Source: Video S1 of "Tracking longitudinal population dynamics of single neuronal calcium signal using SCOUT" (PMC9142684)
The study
The authors develop a computational method for identifying the same neurons across repeated calcium imaging sessions, and test it on simulated, 1-photon and 2-photon recordings from mouse brain.

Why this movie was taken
It illustrates the kind of data a cell-tracking method has to work with. It comes from a long-term 1-photon recording of mouse hippocampus. It does not show raw fluorescence or calcium activity over time: the grey shapes are spatial footprints of neurons, extracted by software from the recordings. Each distinct image is a maximum projection from six concatenated sessions. There are seven such images in order, and the series is played twice, so the restart halfway is not a biological event. Example tracked neurons are labelled by colour. Single panel. The interval between sessions, the scale, and the genotype, calcium indicator and any treatment for this particular recording are not stated, and no clock or scale bar is printed.

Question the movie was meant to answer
How do the extracted neuron footprints compare from one group of sessions to the next in a long-term recording?

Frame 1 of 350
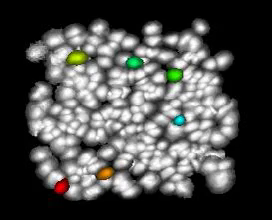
The system is a population of neurons in the hippocampus of a living mouse, probably the pyramidal cells of CA1, whose cell bodies lie in a thin, crowded sheet. When such a neuron fires a burst of action potentials, calcium enters through voltage-gated channels and an indicator brightens for a second or so. Extraction software groups pixels that brighten together into one footprint per putative neuron, so a cell that stays silent generally goes undetected even though it is alive and in place. In other long-term CA1 recordings, the set of active cells overlaps less and less as days pass [PMC4749549]. The experiment asks whether each neuron can still be recognised despite that turnover and despite small tissue or focus shifts.

In this first group of six sessions, a large part of the population has been active enough to be detected: nearly 190 footprints can be told apart, and more may be hidden by overlap. They abut and overlap as expected for a packed cell layer seen without optical sectioning. Footprints at the margin tend to be broader, probably from defocus or lens aberration rather than larger somata. Six scattered neurons carry identity labels, the reference points for later images. Footprint brightness cannot be read as calcium level or firing rate here.

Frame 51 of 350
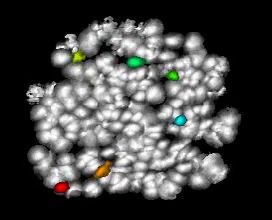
The neurons appear to be holding their places while the set detected around them changes. By the third group of sessions, all six labelled neurons are still found within about a third of a cell width of where they began, as expected of mature cell bodies anchored in the layer. This is not independent proof of identity, since the tracker probably relies on position itself.

Around them, the second group yields about as many distinguishable footprints as the first, but the third drops from about 190 to 160. Many unlabelled footprints are lost, gained or redrawn, especially at the margin, where gaps open and ragged patches replace rounded ones. Some neurons probably fell silent while others became active, but a focal shift or weaker signal could produce the same turnover, so cell death need not be invoked.

The labelled neuron at the upper-left edge broadens in the second group, then shrinks to an irregular patch about a third of that area in the third. The labelled neuron at the upper right shrinks in two steps to half its first area, and the one near the lower edge gains a tail. Somata are unlikely to remodel this way. More likely, fewer or dimmer transients, or overlap with neighbours, left the software less signal to outline each cell.

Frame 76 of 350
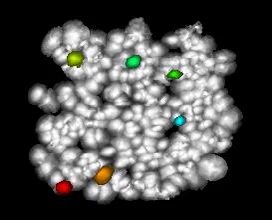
The population yields a fuller set of footprints in this fourth group of sessions, and many outlines become smooth again, which fits the earlier view that the third group's distortions came from poor sampling of stable cells. The number of distinguishable footprints rises from about 160 back to nearly 190. The labelled neuron at the upper-left edge nearly doubles in area to a broad, rounded footprint, and the one near the lower edge loses its tail and broadens. Ragged patches at the left and lower-right margins give way to smooth, soma-like shapes. Better focus, stronger signal or more frequent transients could all contribute. The recovery is incomplete: the labelled neuron at the upper right stays at half its first size, and a ragged patch appears on the upper-right margin.

The earlier layout does not simply come back. Unlabelled neurons fill gaps beside the upper-middle labelled cell and along the right margin. Adult hippocampal pyramidal cells are not known to be replaced, so these were probably present but silent or undetectable before. Footprints also drop out: an indentation on the left margin deepens, and a neighbour just below the labelled neuron right of centre disappears, so an existing gap now reaches that cell. All six labelled neurons stay near their earlier positions.

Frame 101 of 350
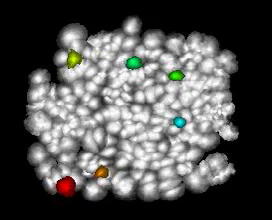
The detected hippocampal layer becomes more completely tiled in this fifth group of sessions, although the number of distinguishable footprints hardly rises. Dark area inside the layer falls by almost half: footprints fill the gap beside the labelled neuron right of centre and much of the indentation along the left margin. Such refilling fits neurons that were present but silent or undetected, rather than tissue that had lost cells. Some of it may instead come from broader, blurrier outlines, since footprints near the margin are larger on average than before. Detection still falls elsewhere: a footprint at the upper-left margin disappears, and a cleft opens at the lower right.

All six labelled neurons stay within about a third of a cell width of their starting positions, but their outlines change in opposite directions. The one at the lower-left corner grows in area by about two thirds while its labelled neighbour shrinks by half, and the upper-left one becomes angular, with a broad footprint just below it. A uniform change in focus or signal would not easily explain this mixture. Each cell's own activity, and how the software divides light shared with active neighbours, probably contribute, though local tilt of the tissue remains possible.

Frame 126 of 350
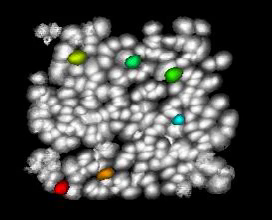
The hippocampal population gives a better-separated, though not clearly smaller, set of detected neurons in this sixth group of sessions. About as many footprints can be told apart as before, but dark area inside the layer more than doubles. Gaps open below the upper-middle labelled cell and as a cleft at the lower left, while many footprints on the right become clean ovals. Fewer neighbours active at the same moments would leave less shared light for the software to divide, but a different focus or better alignment could also sharpen the outlines. Change is not uniform: neurons reappear in the lower-right cleft and along the upper margin, and ragged footprints, probably poorly sampled cells, emerge beyond the upper-left margin and near the lower-left corner.

All six labelled neurons again lie close to their starting positions. The lower-left pair reverses its previous change, with the corner cell shrinking and its neighbour lengthening. The upper-right cell grows by about two thirds, back to its first size, and the upper-left cell regains a smooth oval. Such reversals fit changing signal and demixing around stable somata better than growth or shrinkage. Elongated footprints share a tilt on both sides of the layer, as they did in the first group, so cell orientation, optics or tissue motion may also contribute.

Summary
Hippocampal neurons become detectable here when their calcium transients let software separate them from neighbours, so each footprint reflects a cell's activity and optical visibility, not simply its presence. In the first session group (frame 1), active neurons formed a crowded layer of nearly 190 distinguishable footprints. The second (frame 26) was similar. By the third (frame 51), the count fell to about 160, the margin became ragged and several labelled cells were distorted. Count and smooth outlines partly recovered in the fourth (frame 76), the layer was most completely tiled in the fifth (frame 101), and a similar number of cells was better separated in the sixth (frame 126). The seventh (frame 151) had about 175, with another rearranged margin.

All six labelled neurons stayed within about a third of a cell width of their starting places, as expected of anchored mature somata. Four of the six outlines shrank and broadened up to two- or threefold and reversed, which fits changing activity, focus and signal separation better than remodelling. In other long-term CA1 recordings the active subset also changes across days [PMC4749549]. Frame numbers give only the order of groups, not elapsed time, and the replay from frame 176 adds no biology.

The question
The movie answers partly. Neuron footprints keep their positions better than their outlines. All seven groups show all six labelled neurons near the same places, while the upper-left cell changes from oval to irregular patch, rounded, angular and oval again. Surrounding neurons enter and leave the detected set throughout, at the margin and inside the layer. From one group to the next, only about 30 to 55% of footprint centres have a counterpart within about a fifth of a cell width, against about 11% by chance. This is not a turnover rate, because redrawn outlines and small shifts also break matches. The movie cannot say how much turnover is activity rather than focus or extraction, nor prove identity, because six chosen examples may be favourable and tracking may use position itself.

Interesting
1. The sixth group (frame 126) resembles the first (frame 1) more than any other pair of groups resemble each other: about 63% of footprint centres coincide, against about 30% between the fifth and sixth. In other CA1 recordings, overlap of active cells declines gradually with elapsed time [PMC4749549], so this return does not look like simple drift. The focal plane may have returned, or the mouse may have repeated an earlier condition. The resemblance is clear, the cause uncertain. Comparing overlap with focus and behaviour records would test this.

2. The small labelled neuron right of centre and the upper-middle one keep their footprint area within a few percent of their means, while the other four vary by about a quarter. Since the variable upper-right cell is not at the margin, edge optics alone are a poor explanation; more reliable activity or fewer overlapping neighbours are possible. Confidence is low from six cells; transient rate and footprint stability could be compared against radial position and local crowding.

3. A dark seam recurs near the lower-left neurons in every group, though its width varies; it is the largest of several small spots inside the layer that stay dark. A blood vessel could exclude somata there, or local cells may rarely fire. Confidence is low to moderate; raw mean images, a vascular dye or a structural nuclear label would distinguish these.

